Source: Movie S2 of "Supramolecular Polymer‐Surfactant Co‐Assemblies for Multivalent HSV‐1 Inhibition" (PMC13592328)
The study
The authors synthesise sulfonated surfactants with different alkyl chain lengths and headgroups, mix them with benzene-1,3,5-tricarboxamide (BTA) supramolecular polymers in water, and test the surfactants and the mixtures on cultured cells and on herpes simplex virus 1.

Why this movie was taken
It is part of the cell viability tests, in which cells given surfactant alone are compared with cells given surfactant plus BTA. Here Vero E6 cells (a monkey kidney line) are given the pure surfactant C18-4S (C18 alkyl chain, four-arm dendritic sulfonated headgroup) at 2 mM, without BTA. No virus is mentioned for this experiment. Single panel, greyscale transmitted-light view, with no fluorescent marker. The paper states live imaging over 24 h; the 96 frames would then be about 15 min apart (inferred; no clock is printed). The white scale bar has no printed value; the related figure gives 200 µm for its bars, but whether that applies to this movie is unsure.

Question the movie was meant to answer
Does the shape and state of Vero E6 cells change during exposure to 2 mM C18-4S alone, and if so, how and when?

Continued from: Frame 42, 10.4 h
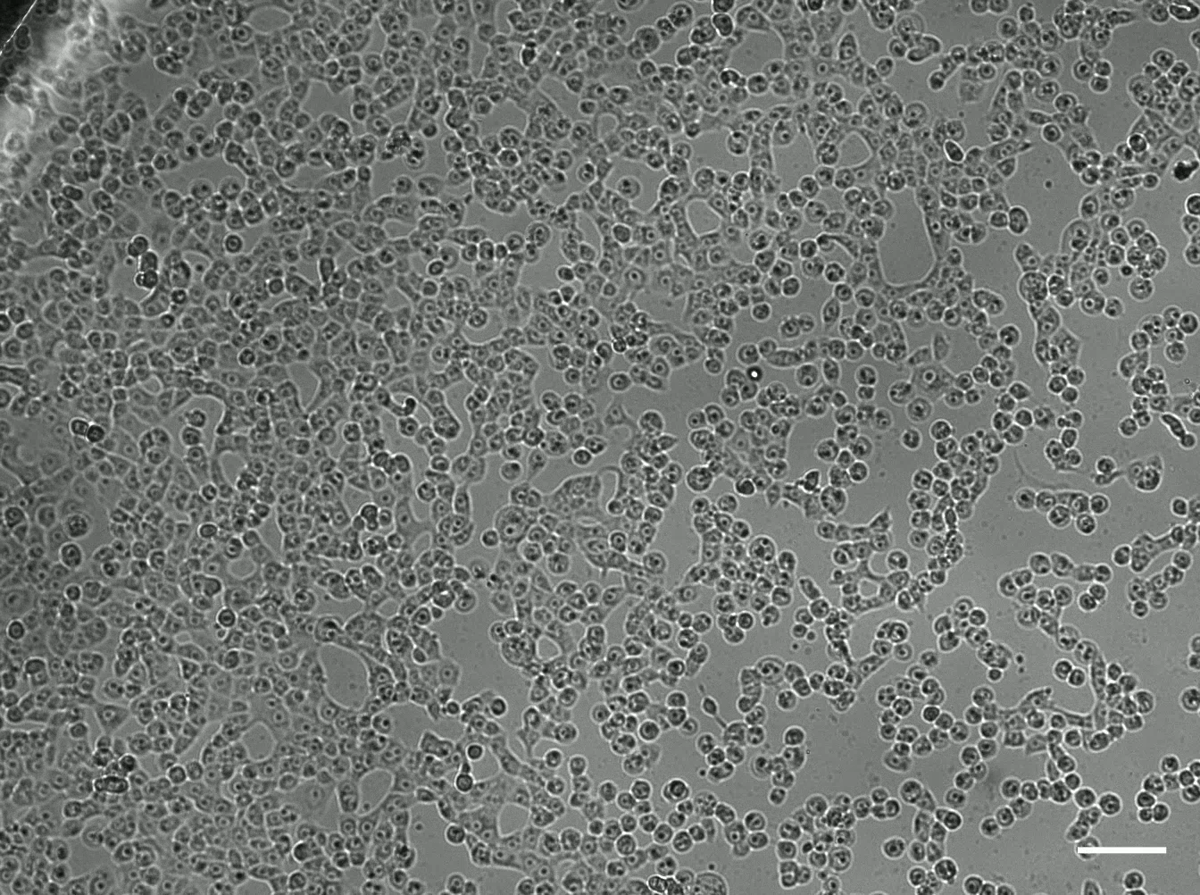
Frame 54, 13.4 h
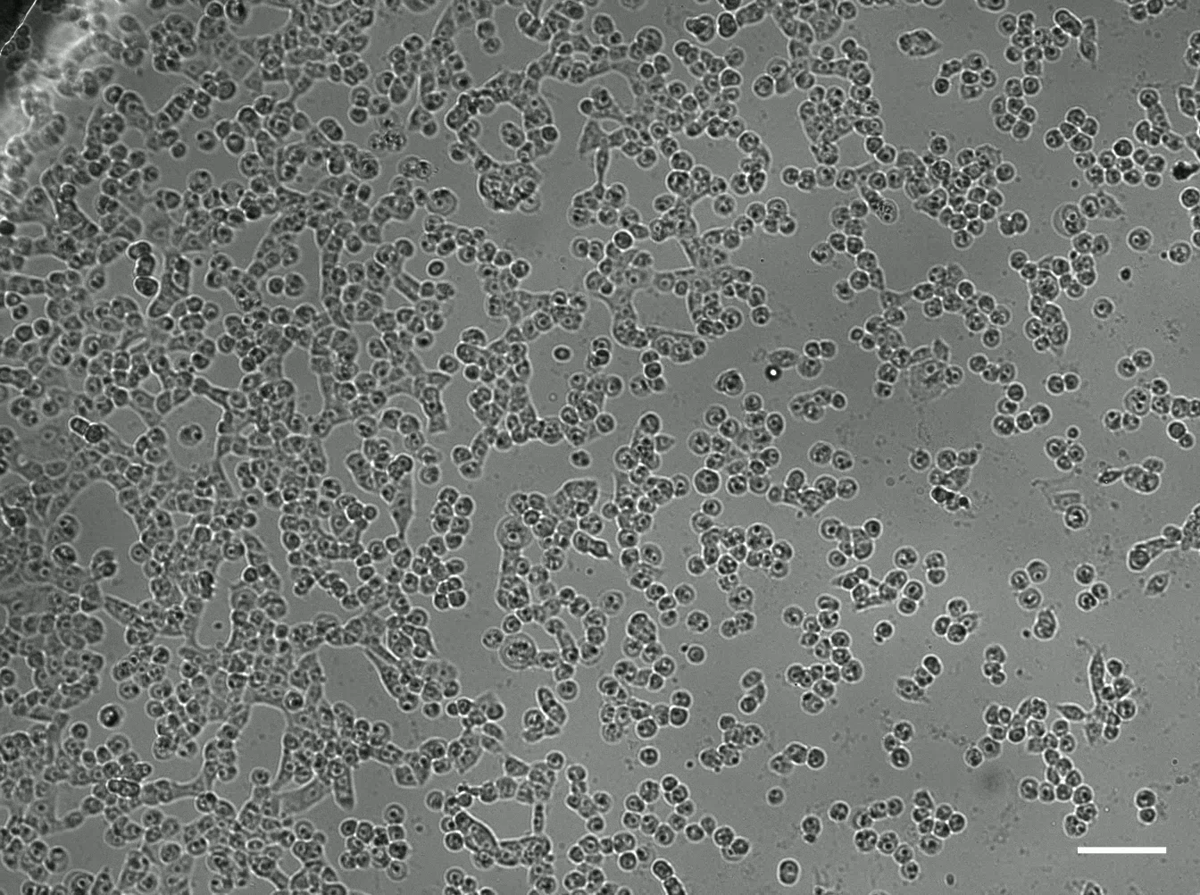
The Vero E6 cells now begin to lose one another as well as the substrate. On the sparse side, long chains break into pairs and small clusters, and the area covered by cells falls by about a quarter, so the bare area grows because cells have left, not just contracted. One tight central cluster holds until about 12.9 h, then loosens and thins by 13.4 h. Cell-cell contacts thus outlast spreading but also fail, perhaps as cortical actin and cadherin links run down or medium flow pulls loose cells away.

The crowded side contracts into a network of cords around wide openings, probably because remaining junctions transmit tension between fewer anchors. The large oval hole that resisted earlier shows such tension: the cells along one side stretch to a thread by 11.4 h and part by 11.6 h, their ends drawing back, while its curved lower rim lasts longer.

Fine residue appears on bare substrate, probably retraction fibres or membrane left by detaching cells. A few clumps turn granular and irregular, which suggests death by apoptosis or membrane damage. Yet most rounded cells keep sharp edges and dark internal structure, so mass lysis is still not evident; their viability remains unknown.

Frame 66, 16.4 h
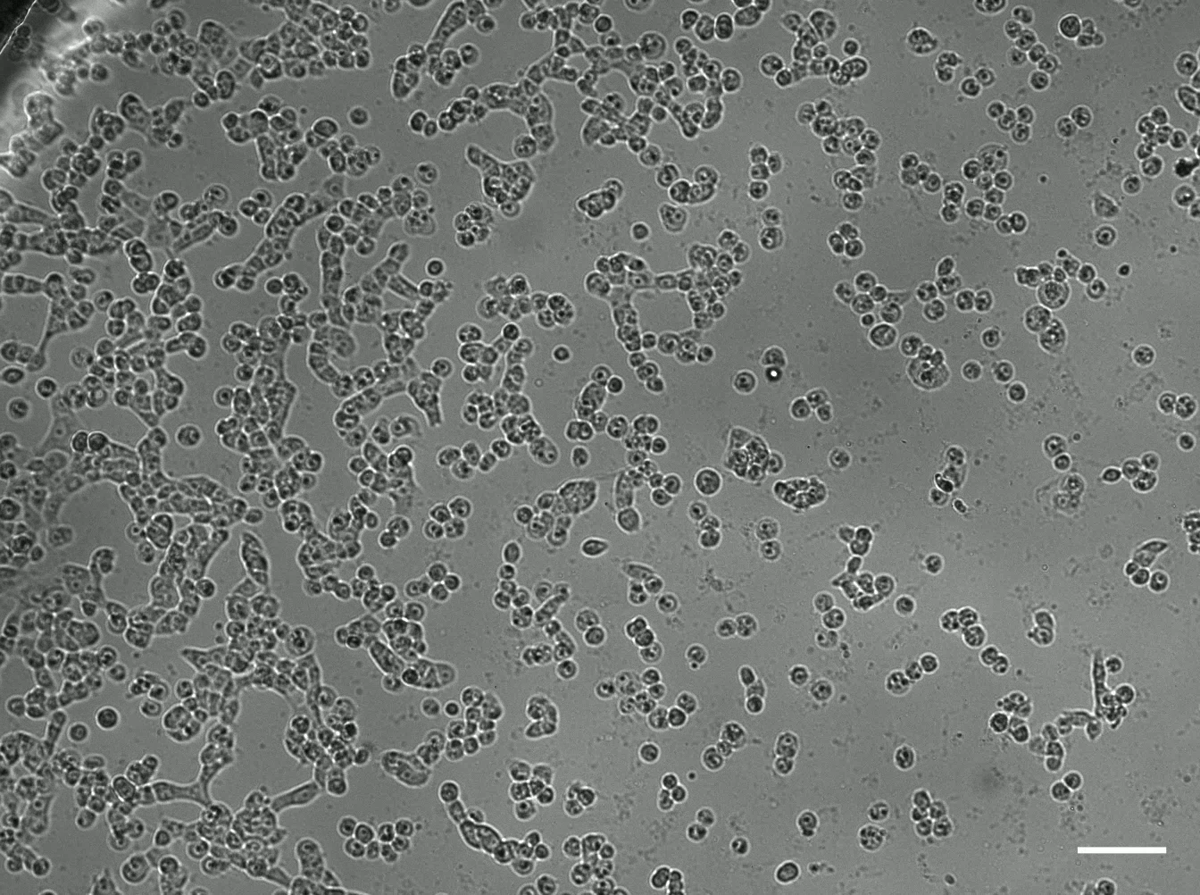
The crowded side of the Vero E6 sheet now breaks up as the sparse side did earlier: its cords thin and part into islands and chains, with few flat patches left. Near the upper centre, a tapering cell loses the thread tethering it to a cluster by 14.4 h. A broader stalk nearby gives way between 15.4 and 15.9 h, leaving a shortened stump on its cluster. This suggests that the links were under tension, although passive elastic recoil would look similar to actomyosin pulling.

Cell-cell contacts do not fail evenly. A frame of cells around a roughly rectangular opening partly persists, and right of centre a loose group draws into a compact aggregate by 16.4 h, perhaps because remaining junctions outcompete substrate adhesion. Elsewhere cells keep disappearing, leaving more residue on the bare substrate, so detachment or death continues. Most remaining cells keep sharp edges and dark interiors; gradual loss still fits better than abrupt mass lysis, but their viability is unknown.

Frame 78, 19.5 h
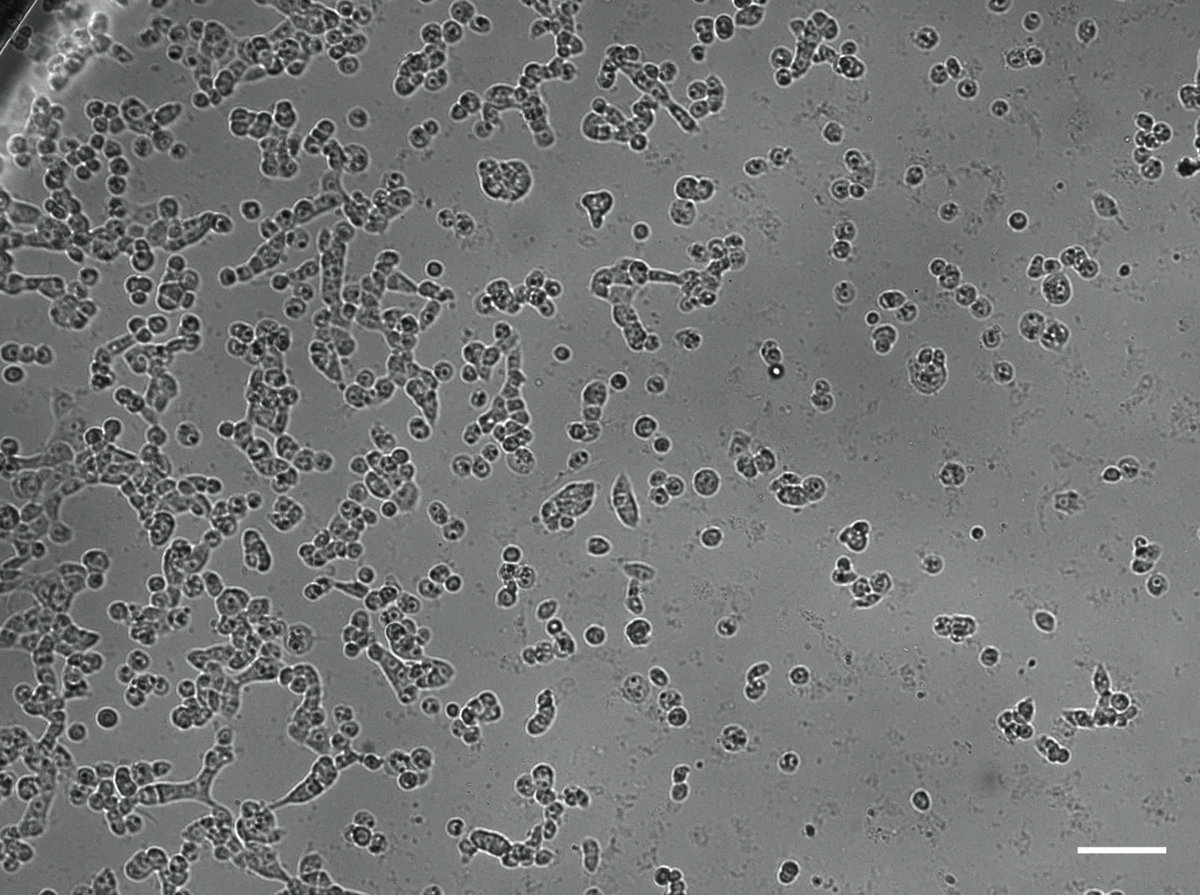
The remaining Vero E6 cells keep losing substrate and neighbours: crowded-side cords split into smaller islands, while cells disappear from the sparse side and residue becomes more conspicuous. The rectangular frame's lower side comes off its right side by about 17.4 h and is reduced to an isolated cell by 18.9 h, leaving an upper bridge and a limb, so junctions fail link by link. Loss is gradual, without abrupt, field-wide lysis.

Junctions that hold still shape their groups. The stumped cluster near the upper centre rounds into a smooth-edged aggregate by 18.9 h, as if cortical tension and cell-cell adhesion outlasted its anchorage. The compact aggregate right of centre instead dwindles to a few cells, so drawing together does not secure survival or attachment.

Not every cell is round. Near the centre, two cells joined end to end, an elongated one and a round one, draw into a common spindle with a boundary still visible between them, and a crowded-side cell tapers into a thinning tether. Some anchorage therefore persists, perhaps with a working cytoskeleton, but shape cannot establish viability.

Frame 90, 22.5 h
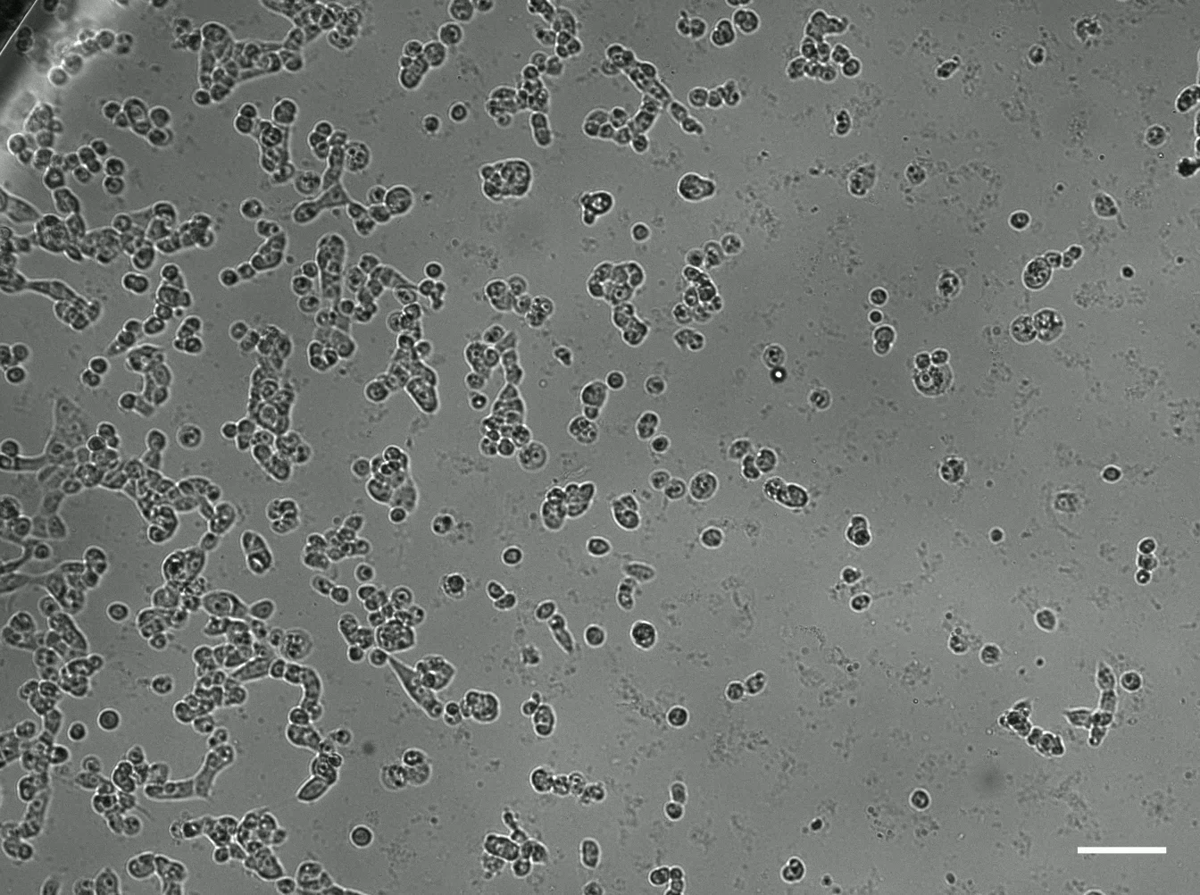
The remaining Vero E6 cells keep losing anchorage and contacts, with no burst of lysis even this late. The upper bridge of the rectangular frame thins to a thread by 20.0 h and parts by about 20.5 h, and each side draws into its own cluster. In the lower crowded side, a forked group loses one leg to its neighbours between 20.0 and 20.5 h, and the tapered cell opposite loses its long tether between about 21.5 and 22.0 h and shortens into a blunt wedge. The central spindle of joined cells shortens into a compact cluster with two or three rounded profiles between 20 and 21 h, so its anchorage was temporary but its junctions held. Other links persist: one lower crowded-side cell is still drawn out between two clusters, and a few flat cells survive at the far crowded edge.

Sparse-side cells continue to disappear, leaving residue. A few that stay become dark, granular and irregular, fitting apoptosis or membrane damage. One large round body with granules is a big cell that had stayed flat until about 15 h, with two small cells attached, so it is not merely a clump. Most others keep sharp outlines, so slow attrition fits best. Dying cells probably contribute, but viability and C18-4S's role need a dye and a control.

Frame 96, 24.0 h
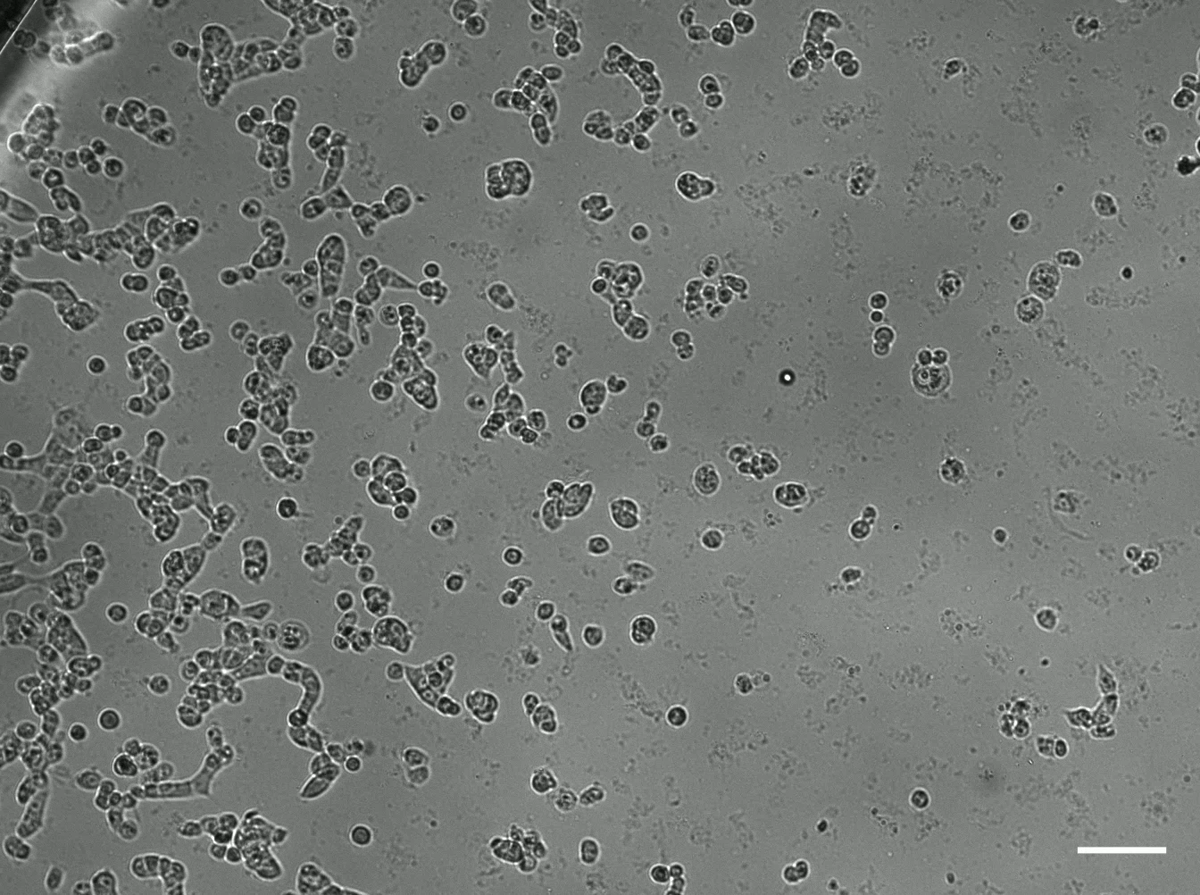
The surviving Vero E6 cells end the recording still losing anchorage and partners, mostly one at a time. The lower crowded-side cell that had stayed stretched between two clusters loses its upper link around 23.2-23.5 h and shortens into a broad wedge, consistent with released tension. Nearby, a four-cell rosette dwindles stepwise to one dark, round cell, while a neighbouring cluster's last flat lobe rounds up after 23.5 h. Sparse-side cells also vanish or turn granular, fitting detachment plus some death. A few tapered, anchored cells remain, mainly at the crowded edge.

Over 24 h, the sheet therefore fails in sequence: local gaps within the first hour or so, mass rounding at about 6-10 h, then loss of cell-cell contacts and cells. This slow order argues against immediate membrane solubilisation and suits progressive, probably C18-4S-driven failure of adhesion and cell health. Without a control or viability dye, neither the cause nor the fraction killed is established.

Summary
Vero E6 cells form an epithelial sheet held flat by integrin anchorage, cell-cell junctions and cortical actin, all dependent on an intact plasma membrane. C18-4S could disturb that membrane through its C18 chain. At 0.0 h the sheet is nearly confluent. Within the first hour or so, cells begin to pull back locally and smooth-edged gaps open, mainly among the large, less crowded cells. Some cells nevertheless still divide: about five probable or clear divisions are seen right of centre between about 3.5 and 5.1 h. Between about 6 and 10 h, cells round en masse, starting on the sparse side and reaching the crowded side last. Rounded cells stay joined in chains and cords, so spreading fails before most cell-cell contacts. From about 11 h links also part, increasingly so after 13 h, and cells disappear, leaving residue on the substrate. By 24.0 h the sparse side is almost bare, its cell cover about a fifth of the peak at 10 h, with scattered round or granular cells, while the crowded side keeps clusters and a few tapered, anchored cells. No abrupt mass lysis is seen.

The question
The movie partly answers it. The cells clearly change shape: they are a nearly continuous sheet at 0.0 h, locally open at 1.5 h, regionally rounding at 7.3 h, broken into cords and clusters at 16.4 h, and sparse at 24.0 h. The timing (inferred from frame number) and the divisions at up to 5 h favour slow failure of adhesion and cell health over immediate membrane solubilisation. Their state is less certain: granular, irregular cells and progressive loss suggest some death, but without a viability dye, rounded cells cannot be called alive or dead. In the paper's other movie, also 96 frames, cells of similar appearance stay a spread sheet with only small gaps to the end, so filming alone need not cause the collapse. Its treatment was not identified to me, however, so it is not a matched control, and C18-4S is the probable rather than proven cause.

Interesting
First, rounding advances from sparse to crowded cells. Crowding may protect through mutual support or a smaller surfactant dose per cell. I am confident of the order but not of the cause, because the crowded side also lies nearest the apparent well edge. Seeding uniform densities and imaging several well positions would separate these.

Second, cells lose spreading hours before they lose one another, and some groups compact into smooth-edged aggregates. Integrin anchorage may fail before cadherin junctions. The order is clear, the molecules a guess; live paxillin and E- or N-cadherin reporters, with myosin inhibition by blebbistatin, would test it.

Third, a few large round bodies with granules appear from about 6 h. At least two are large, spread cells that rounded up, one at about 6 h on a trailing fibre and one that stayed flat until about 15 h. They need not be clumps or engulfed neighbours, but whether they are polyploid, fused or swollen is a guess. Confocal imaging with membrane, nuclear and propidium iodide dyes would distinguish these.

